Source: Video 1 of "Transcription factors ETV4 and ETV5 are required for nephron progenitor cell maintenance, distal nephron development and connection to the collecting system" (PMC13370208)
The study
The authors delete Etv5 in nephron progenitor cells and their descendants with Six2-creEGFP, in mice that also lack Etv4 everywhere, and ask what the two factors do in nephron formation.

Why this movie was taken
It follows whole embryonic day 12.5 mouse kidneys cultured on a membrane for 3 days. Top row: control littermate; bottom row: Etv4/5 mutant. Left column: brightfield; right column: GFP (green), the endogenous fluorescence of Six2-creEGFP, used to show Six2-expressing nephron progenitor cells. Wide-field microscope. The methods give one image every 30 min, but 65 frames at that interval would not cover 3 days, so the interval between movie frames is unsure; no clock is printed. Scale bars 500 µm.

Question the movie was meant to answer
How do the Six2-GFP cells behave over time in culture in control and mutant kidneys, and do the two differ?

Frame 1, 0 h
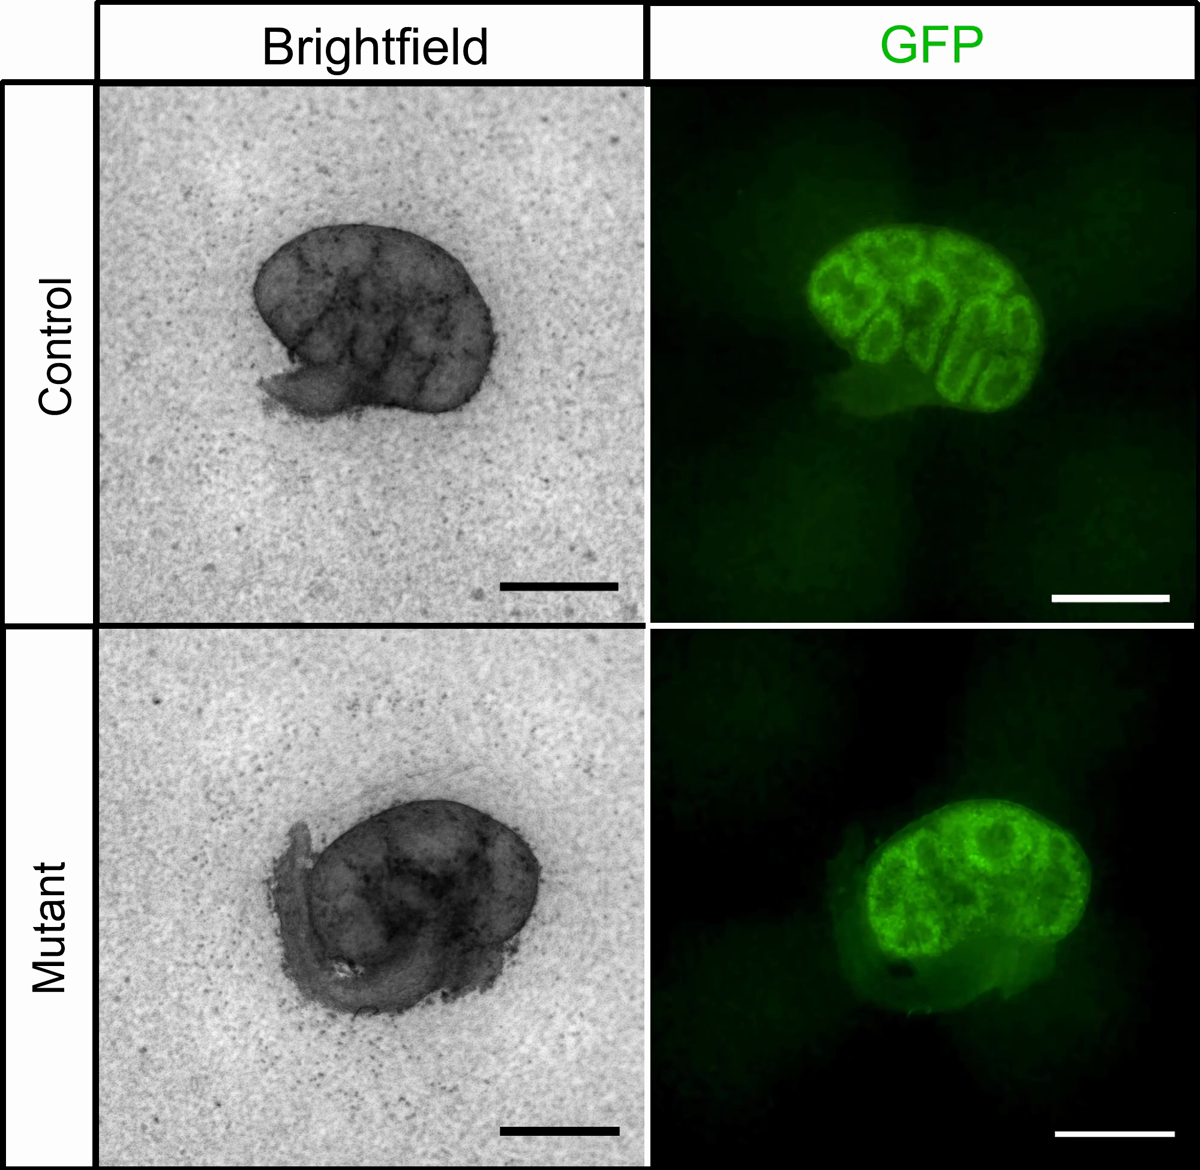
Each explant is a whole E12.5 kidney, in which the epithelial ureteric bud branches into surrounding mesenchyme. Nephron progenitors expressing Six2 normally cap the bud tips. They secrete GDNF, which acts through RET to drive branching, while WNT9B from the bud and FGFs help balance their renewal against commitment. Committed cells lose Six2, cluster as pretubular aggregates and become epithelial renal vesicles. ETV4 and ETV5 act downstream of RET in the bud and of FGF signalling in progenitors. Etv5 is deleted here only in the progenitor lineage, but Etv4 is missing everywhere, so a bud contribution cannot be excluded.

Both kidneys begin with a substantial progenitor pool and are about 1 mm long. In the control, Six2-GFP cells already form crisp, continuous bands around GFP-poor bud tips, some round and some elongated, so the caps are well organised. Mutant progenitors surround fewer clear tips, and their speckled GFP spreads between them, suggesting looser caps, although tissue thickness and orientation could blur this wide-field view. The ureter carries only faint signal; in the mutant it curls around one pole, so the GFP-poor rim there is ureter rather than bare kidney. The culture will test whether progenitors stay on the tips as branching proceeds; one frame cannot show movement, loss or differentiation.

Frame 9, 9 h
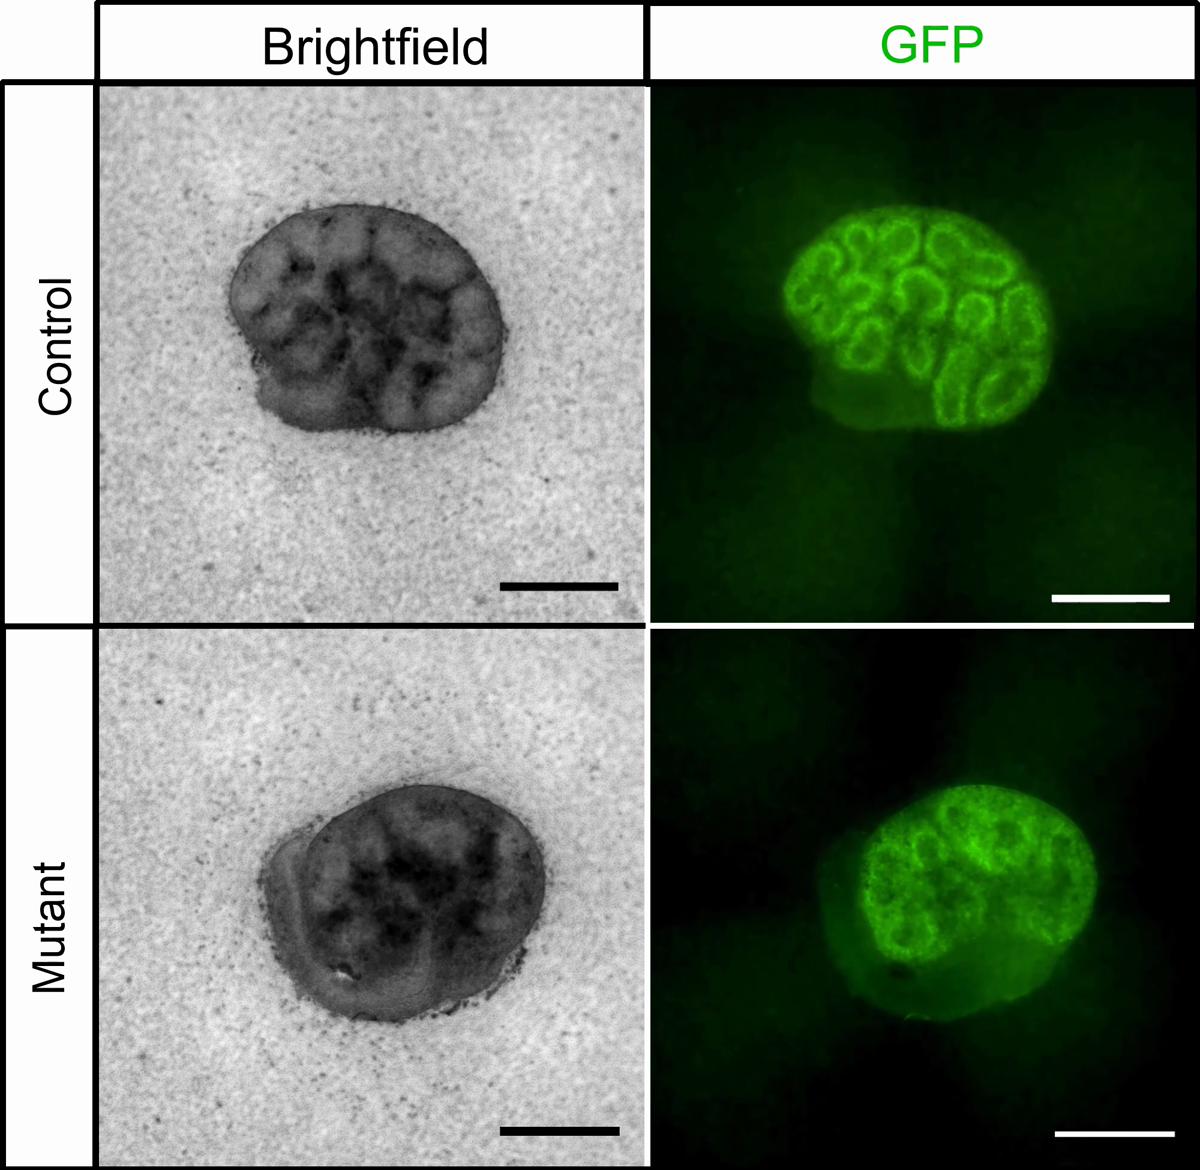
Control progenitors are being divided among new ureteric tips while staying tightly attached to them. One long cap near the end away from the ureter has split into a round ring and an elongated one, and at the opposite end and along the outer edge broad domains have resolved into several smaller rings. This fits tip bifurcation, with each daughter tip inheriting part of the cap, probably sustained by progenitor GDNF acting on RET. The explant also widens by about a tenth to a fifth; growth and flattening on the membrane both probably contribute, and flattening could sharpen the rings.

Mutant progenitors remain abundant but do not sort into comparable caps. Their GFP still fills the space between tips, and its contrast between caps and gaps slips by about a tenth, while the control keeps its contrast. A second clear centre appears in the largest outer domain, so the bud is probably still branching beneath them. The mutant probably holds progenitors less tightly against tips, which supports the earlier reading. Cell-autonomous adhesion or motility defects and poorer bud signalling remain possible causes; loss of the bud signal WNT11, for example, also loosens progenitors from tips (PMC6281319).

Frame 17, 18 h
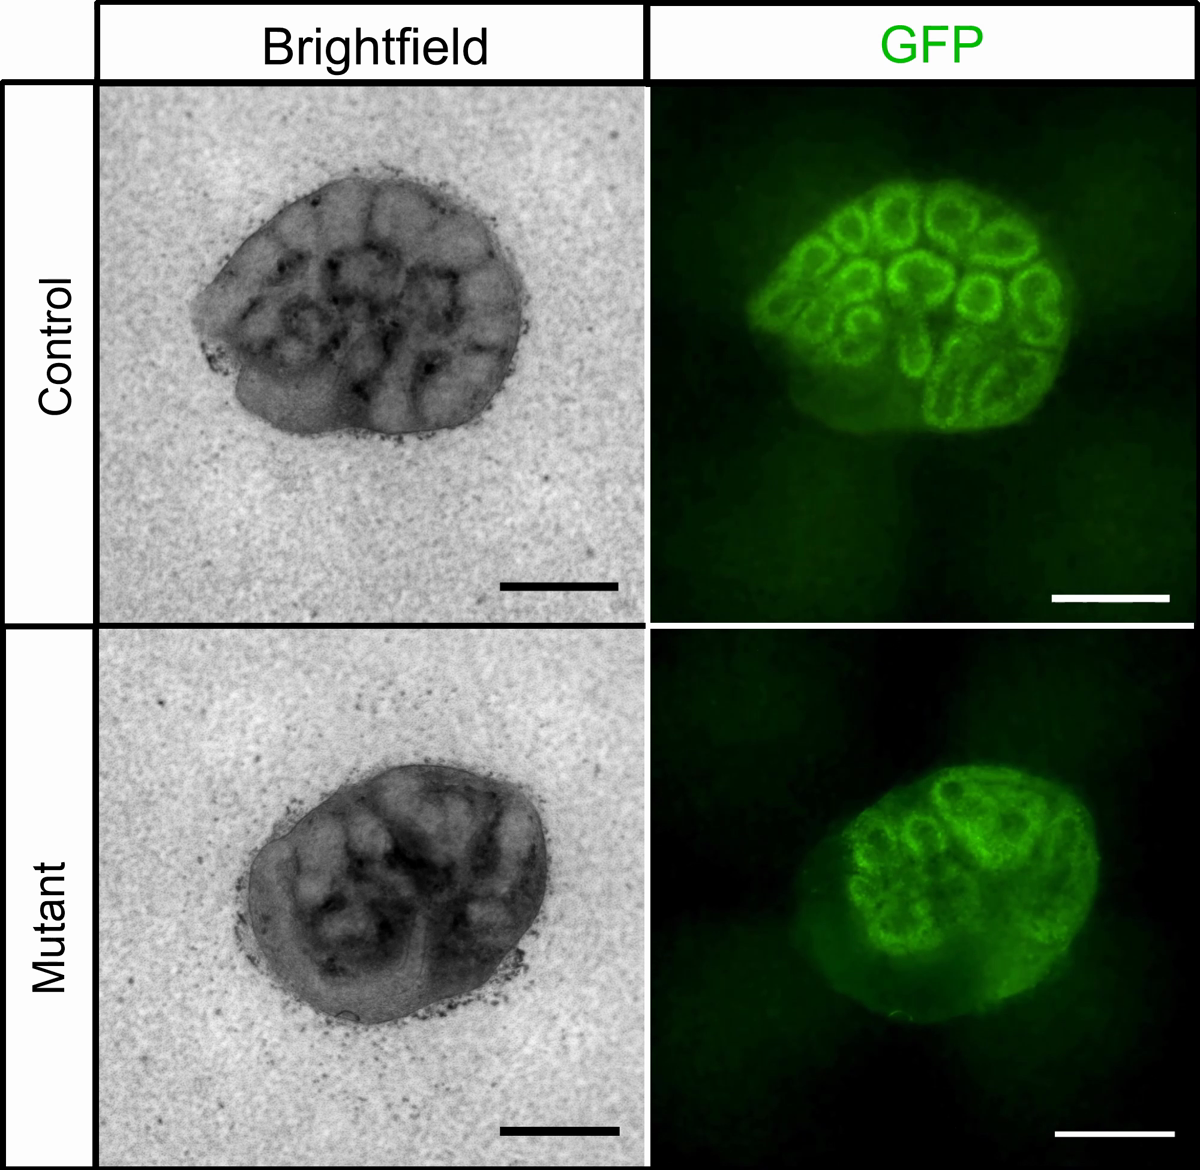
Mutant progenitors are now partly sorting onto ureteric tips. Speckled Six2-GFP that filled the spaces between tips at 9 h gradually gives way to recognisable arcs and rings at the pole wrapped by the ureter and around one outer tip. This corrects my earlier reading: cap assembly looks delayed and incomplete rather than absent. A broad outer domain still fills the space between tips, and signal toward the opposite pole stays diffuse. The GFP lost between tips could reflect progenitors moving to tips, switching off Six2 or dying, and flattening may sharpen the pattern.

Control progenitors keep continuous caps while the tips beneath them enlarge and spread apart. A central cap becomes broader and lobed and one at the outer edge indents, as expected if those tips are preparing to bifurcate, but few clearly complete new splits. The control widens by about a fifth, the mutant by only about 5%, so its branching growth is probably weaker, perhaps from poorer progenitor–bud signalling or loss of Etv4 in the bud.

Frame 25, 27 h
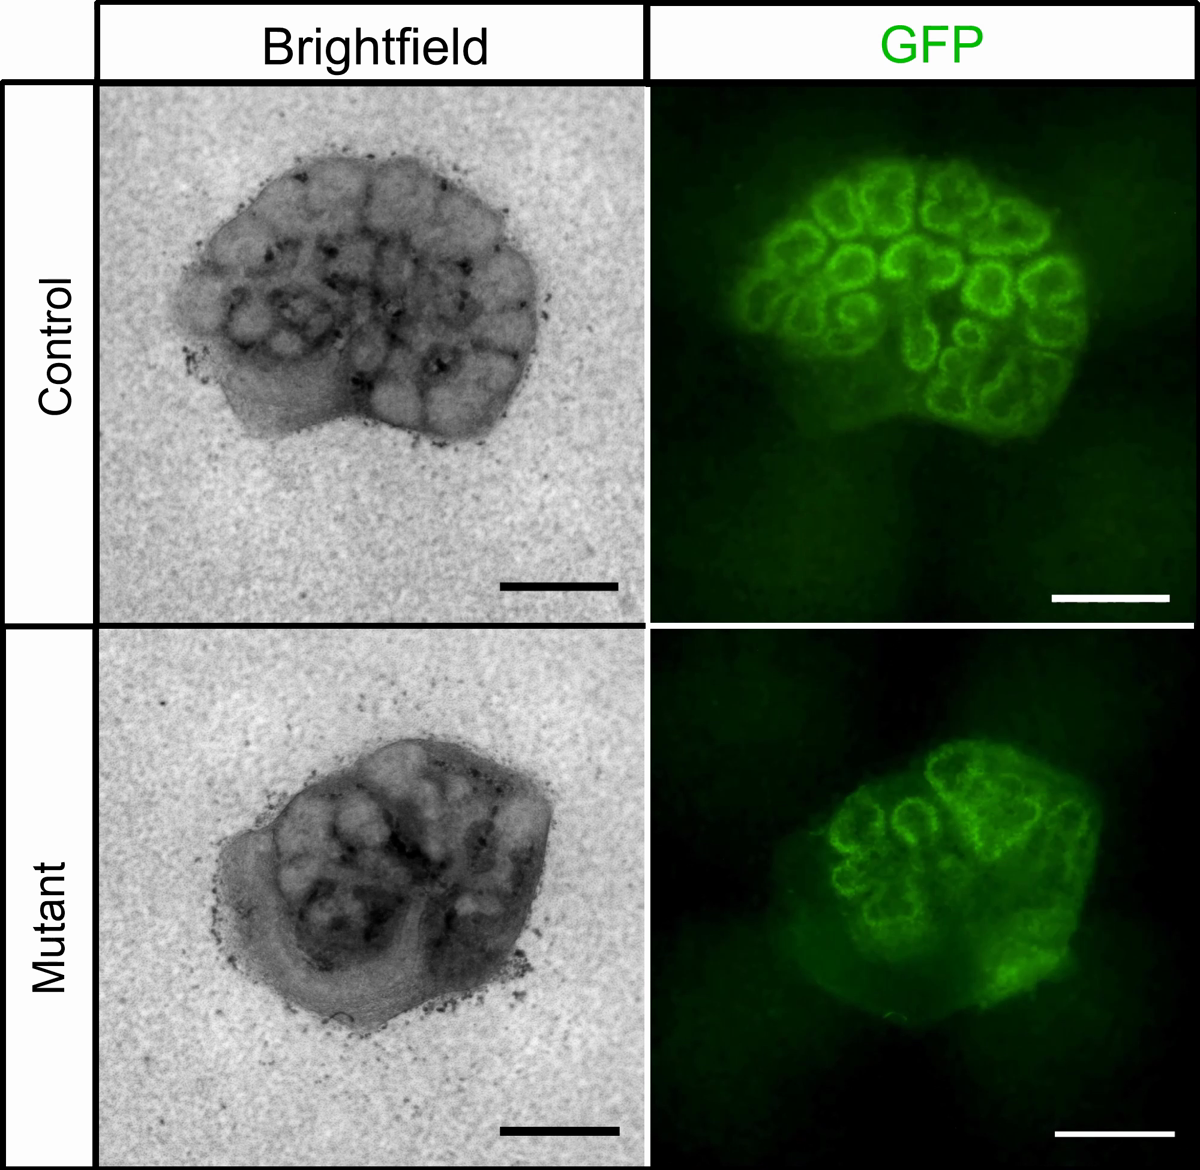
Control progenitors are carrying through the divisions prepared at 18 h. The lobed central cap now dips deeply between two lobes, caps along the outer edge become heart-shaped, and one elongated cap near the ureteric side gradually resolves into a small ring and a lobed remainder. Progenitor bands stay bright and continuous over most of the kidney, so each forming tip probably inherits the cells that sustain its GDNF supply. The caps at the pole away from the ureter are an exception: they become thinner and fainter, through local loss or because tissue there flattens most.

Mutant progenitors sort further onto tips beside the ureter, forming sharper but thin arcs around lobed tips. The large outer domain gains a bright border yet keeps diffuse GFP inside, and signal fades between tips, which migration, loss of Six2 expression or death could each explain. On the other side of the ureter a strip of the tissue margin brightens without rings. It was dim and lay outside the progenitor field at the start, so it is more likely stressed, autofluorescent tissue than a displaced cap, though a few escaped progenitors cannot be excluded.

The control widens by about a tenth and the mutant by roughly half as much, part of it from the spreading ureter, so width is a weak measure of branching.

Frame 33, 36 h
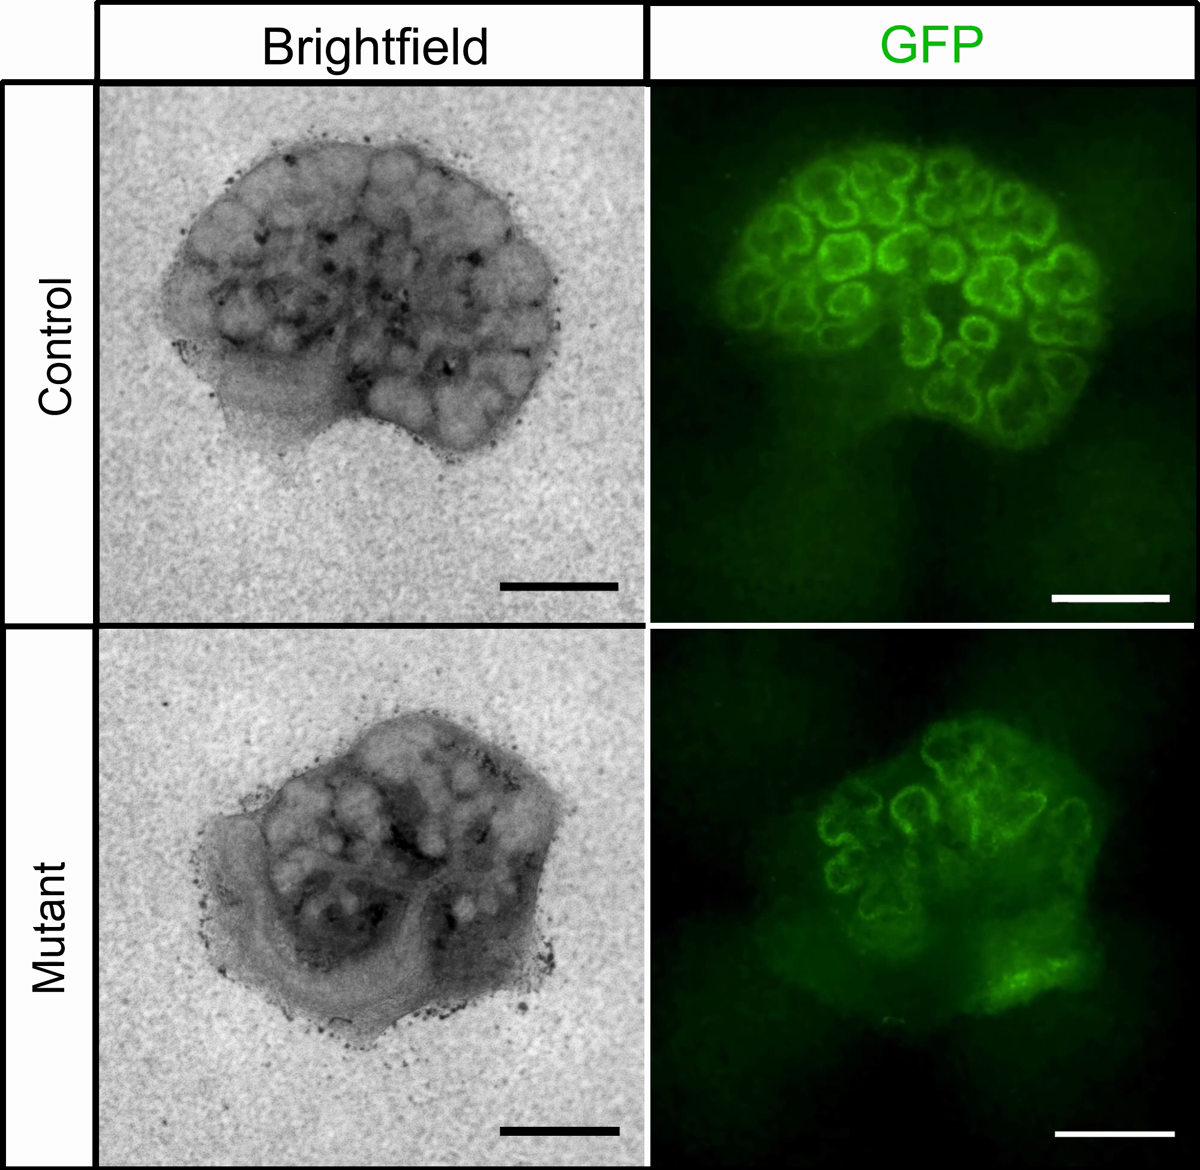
Control progenitors keep pace with branching, while the mutant pool is thinning on the tips. The deeply indented central cap of the control gradually resolves into a C-shaped cap and a separate ring, and caps along the outer edge subdivide into smaller, tightly packed lobes. Across most of the kidney each new tip keeps a bright, nearly continuous band, so progenitor renewal is probably matching what branching and differentiation use up; only the pole away from the ureter stays faint.

Mutant caps instead become fainter, thinner arcs. One small ring becomes distinct beside the ureter, but the large outer domain loses much of its border and inner signal. Pale, rounded tip-like structures persist in brightfield there, so GFP is being lost without the tips collapsing. Bleaching alone is unlikely, because most of the control stays bright and the mutant edge patch persists as a bright streak.

Delayed sorting, my 18 h reading, is therefore insufficient: progenitors are probably being depleted, by early commitment, death or failed renewal, which Six2-GFP cannot separate.

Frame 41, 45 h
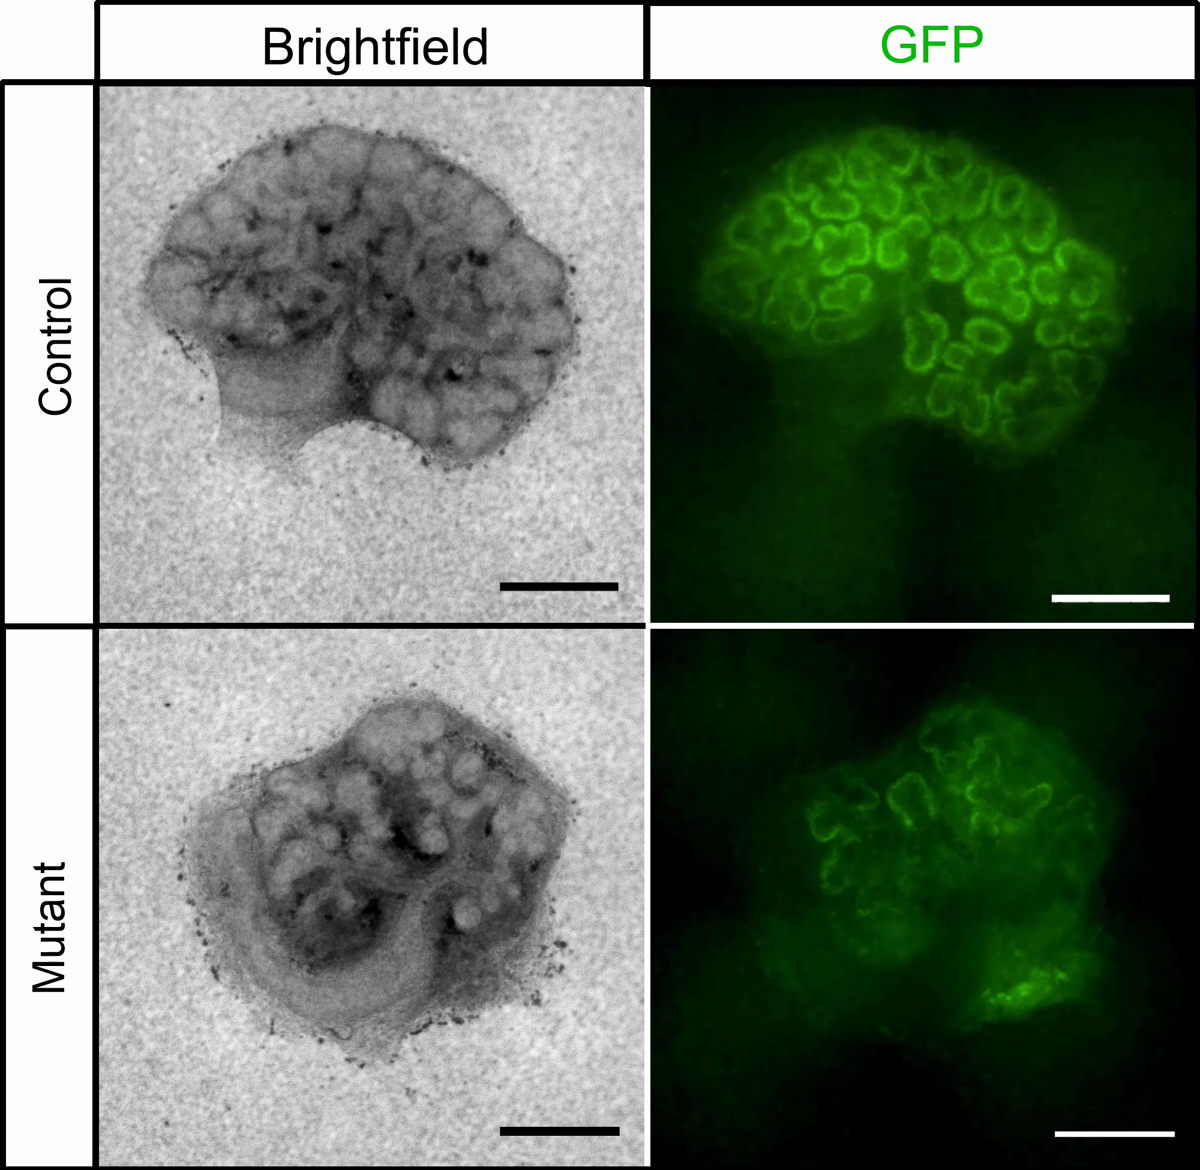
Mutant progenitors keep thinning while the tips beneath them still change shape. The arch-shaped cap between the ureter-side caps and the large outer domain stretches and becomes angular, neighbouring arcs become fine and broken, and the large domain loses its diffuse interior, leaving a thin wavy line around lobed tips. The ring at the outer edge almost disappears. Residual progenitors may still supply some GDNF, so tip remodelling has not stopped. Several pale, rounded bodies sharpen in brightfield where GFP is weak; they may be ureteric tips or early nephron epithelium. If nephron epithelium, they would favour commitment over death, but this needs lineage or nephron markers. The bright edge patch becomes grainier without forming a cap, as dying autofluorescent cells might.

Control progenitors keep dividing into caps: a rounded central cap indents, a small ring elongates, and broad outer caps fold into narrower lobes. At the pole away from the ureter, however, the large cap breaks into short segments over haze although pale lobes remain in brightfield, so even control progenitors are not equally well held everywhere. The control widens by about 7–9%, the mutant by roughly 4–6%. The slow, progressive mutant decline supports failure to maintain the pool.

